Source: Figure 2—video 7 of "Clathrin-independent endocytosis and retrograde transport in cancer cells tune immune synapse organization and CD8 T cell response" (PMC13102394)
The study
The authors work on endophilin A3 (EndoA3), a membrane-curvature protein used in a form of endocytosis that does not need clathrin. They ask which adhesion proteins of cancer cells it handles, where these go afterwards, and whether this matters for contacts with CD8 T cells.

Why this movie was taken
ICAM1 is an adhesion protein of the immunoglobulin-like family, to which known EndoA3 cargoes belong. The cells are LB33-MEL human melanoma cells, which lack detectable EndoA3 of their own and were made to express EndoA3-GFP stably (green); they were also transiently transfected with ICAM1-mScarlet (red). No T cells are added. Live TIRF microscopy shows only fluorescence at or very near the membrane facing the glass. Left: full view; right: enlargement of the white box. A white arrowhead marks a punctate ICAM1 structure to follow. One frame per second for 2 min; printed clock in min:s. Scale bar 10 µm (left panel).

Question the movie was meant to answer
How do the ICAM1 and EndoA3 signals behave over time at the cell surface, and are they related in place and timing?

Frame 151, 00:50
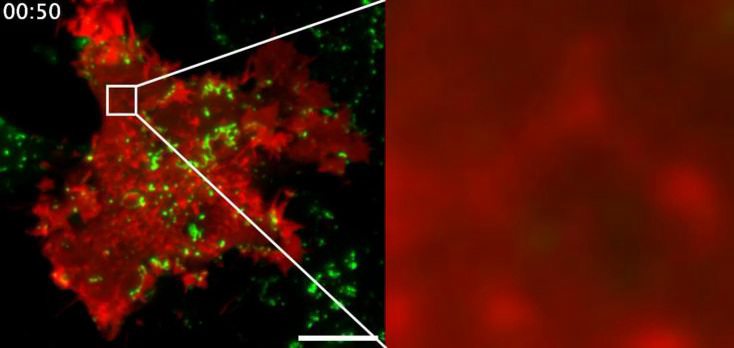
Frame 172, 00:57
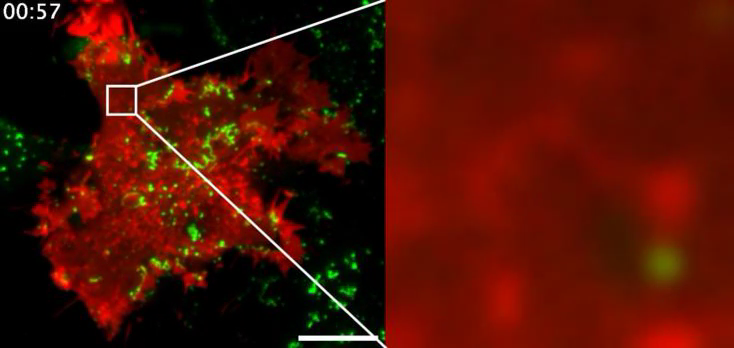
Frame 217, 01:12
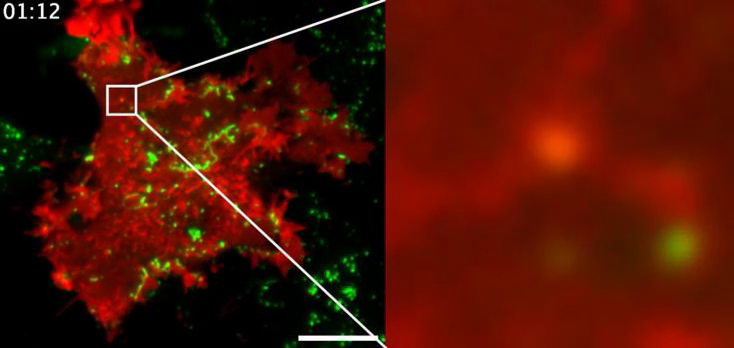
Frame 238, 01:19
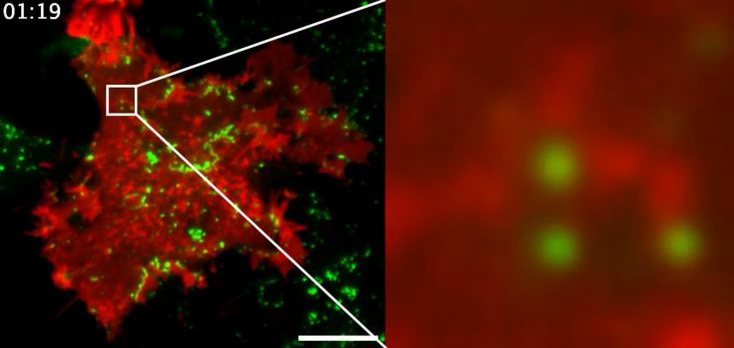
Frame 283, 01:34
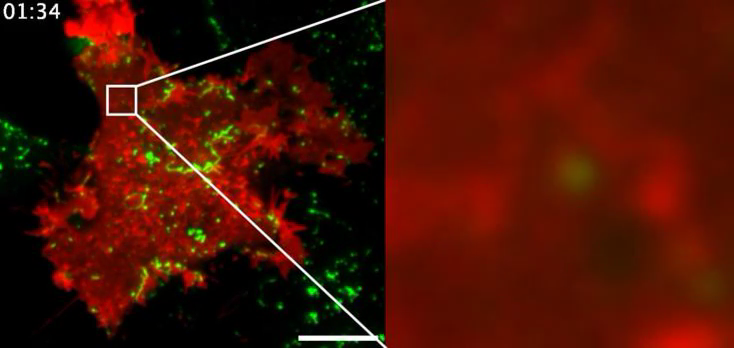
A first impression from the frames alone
An ICAM1 burst and EndoA3 share one spot, then EndoA3 builds as ICAM1 is lost there. Seen: faint EndoA3 at 01:11; a bright compact ICAM1 spot with EndoA3 at 01:12; EndoA3 shifted to one side of it by 01:15; strong EndoA3 with little ICAM1 by 01:18-01:19, while ICAM1 rises on the adjoining ridge. Established: a carrier moving inward would dim ICAM1 in TIRF, and so would lateral spread. Inference: the order could be recruitment to an ICAM1 cluster followed by ICAM1 uptake with the coat left behind. It could also be a vesicle delivering ICAM1 by fusion, with EndoA3 then arriving at the fusion site for retrieval or to bind its curved remnant. The delivery reading reverses the expected direction of traffic and is not covered by the background.

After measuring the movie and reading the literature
One ICAM1 spot spreads before EndoA3 peaks
In one event, a spot of the adhesion protein ICAM1, shown by the authors as an example of uptake, appears within one second and about five seconds later fades while ICAM1 around it rises and the curvature protein EndoA3 builds up, which looks more like delivery to the surface than removal but has not been tested.

First, the limits. This is 1 event in 1 cell, with 0 repeats in 5 other movies. Fusion itself is untested: no pH-sensitive tag, surface-only label, deeper illumination or raw data was available.

The enlarged site shows a fairly even layer of ICAM1 with faint ridges. At 01:11 a faint EndoA3 spot appears. One second later a compact ICAM1 spot appears close by, doubling the local signal. For two frames the colours sit and move together. ICAM1 stays bright for about five seconds, then its core is lost over about three. EndoA3 strengthens over these seconds, peaks near 01:23 and outlasts ICAM1. The first reader's sequence is right.

The new measurement concerns the surroundings. If the spot were pulled inward, its light should simply go. Instead, as the core falls, ICAM1 rises 0.3-0.75 µm away, on and off the ridge and in four directions. At 0.5-0.6 µm it reaches about 20% of background, against a largest control value of 8% in 66 samples. The images show the spot loosening and merging with the ridges. Sudden arrival, a pause and outward spread resemble a fusing carrier (established knowledge; spreading model in a check, abstract only). I put delivery at about 50%.

Several results weaken this. The surroundings had already begun to rise at 01:13-01:14, lost that rise at 01:15, and stayed raised past 01:25. They gain more light than the spot held. Ridge change or membrane nearing the glass may therefore contribute (about 25%); uptake stays possible (about 20%).

As a general behaviour it is not supported. In this cell 5 of 17 sudden ICAM1 onsets, this one included, gained EndoA3, more than at random places. Video 2 had 0 of 44, video 3 had 0 of 3, and video 5's 4 of 15 were matched by the same places at other times. Aligned onsets show no delayed ring rise, and sudden onsets are no commoner than sudden losses overall. In video 4 the marked spot keeps both colours together; in video 3 ICAM1 fades slowly before EndoA3, without a flash.

The paper plots this event as a kymograph, calls it active endocytosis and says both signals disappear simultaneously. Its own plot shows ICAM1 ending first. Delivery is not considered for it in the passages read. Endophilin-A1/A2 at secretory vesicles is the nearest known case. The uptake assays are untouched; this movie alone is ambiguous evidence for uptake.

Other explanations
1. Lateral break-up of a surface cluster, or membrane/fold moving towards the glass, without fusion: about 25%. For: site is on a changing ridge; excess exceeds the flash content, starts early and lingers. Against: compact spot with one-second onset; comparable rise off the ridge.
2. Uptake of an ICAM1 cluster with the EndoA3 coat left behind (the authors' general reading): about 20%. For: EndoA3 is known to act in uptake of Ig-like cargo; EndoA3 rises as the core dims. Against: ICAM1 appears in one second without gradual build-up; the surroundings gain ICAM1 as the core loses it; EndoA3 peaks after the core is gone. Partial uptake after delivery is not excluded.
3. Chance overlap of an unrelated EndoA3 spot: about 5%. For: EndoA3 spots are abundant, others appear nearby in the same seconds; 0 of 44 onsets in video 2 gained EndoA3. Against: co-movement for two frames; 5 of 17 onsets in this cell against 5% at random (binomial p about 0.001, event included; random places not matched for EndoA3 density), with no rise at the same places at other times.
4. Video artefact, drift or bleed-through: under 3%.

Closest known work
Nearest opened, other than the source: PMC7062783 (by keyword): endophilin-A1/A2 on neurosecretory vesicles promote priming and fusion and are proposed to take part in the endocytosis that follows. Same idea; differs in isoform, regulated secretion and cell type. Left as new, if right: EndoA3 with an ICAM1 carrier in a melanoma cell, in 1 event.
PMC13102394 (source; opened): same event plotted, read as uptake; reports fusion of ICAM1 carriers at T cell contacts.
PMC7081352 (opened by keyword): EndoA3 in CD166/ALCAM uptake; most EndoA3 surface spots last under 30 s in TIRF, longer at CD166 clusters, so a 15-25 s EndoA3 spot is ordinary. Delivery not described in passages read.
PMC12457278 (review, opened by keyword): endophilins in exocytosis and its coupling to endocytosis in neurons and secretory cells; EndoA3/ICAM1 under uptake only.
PMC5558267 (opened by keyword): retrieval on fused Weibel-Palade bodies from 20 s after fusion; clathrin-coated.
PMC5525284 (abstract only): model of transmembrane cargo spreading after fusion in TIRF; not EndoA3.

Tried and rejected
Whole-frame drift: none found. Bleed-through: rejected. Single-Gaussian width growth: not usable; width stays 16-20 px to 01:17, then the fit fails as the spot becomes irregular, so it does not itself show broadening; replaced by radial profiles with a null from other times at the same place. Time asymmetry of sudden events (on/off at 5 SD: 17/16, 44/33, 15/27, 3/3 in main, videos 2, 5, 3): no general excess of delivery-like onsets. Ring rise over aligned onsets: no significant rise in main; video 2 rise is at onset, not delayed. EndoA3 rise at onsets: absent in video 2 (0 of 44) and video 3 (0 of 3), not specific in video 5. Two event scripts returned nothing and were rewritten. Video 4 tracking locked onto the printed arrowhead; numbers discarded, picture used.

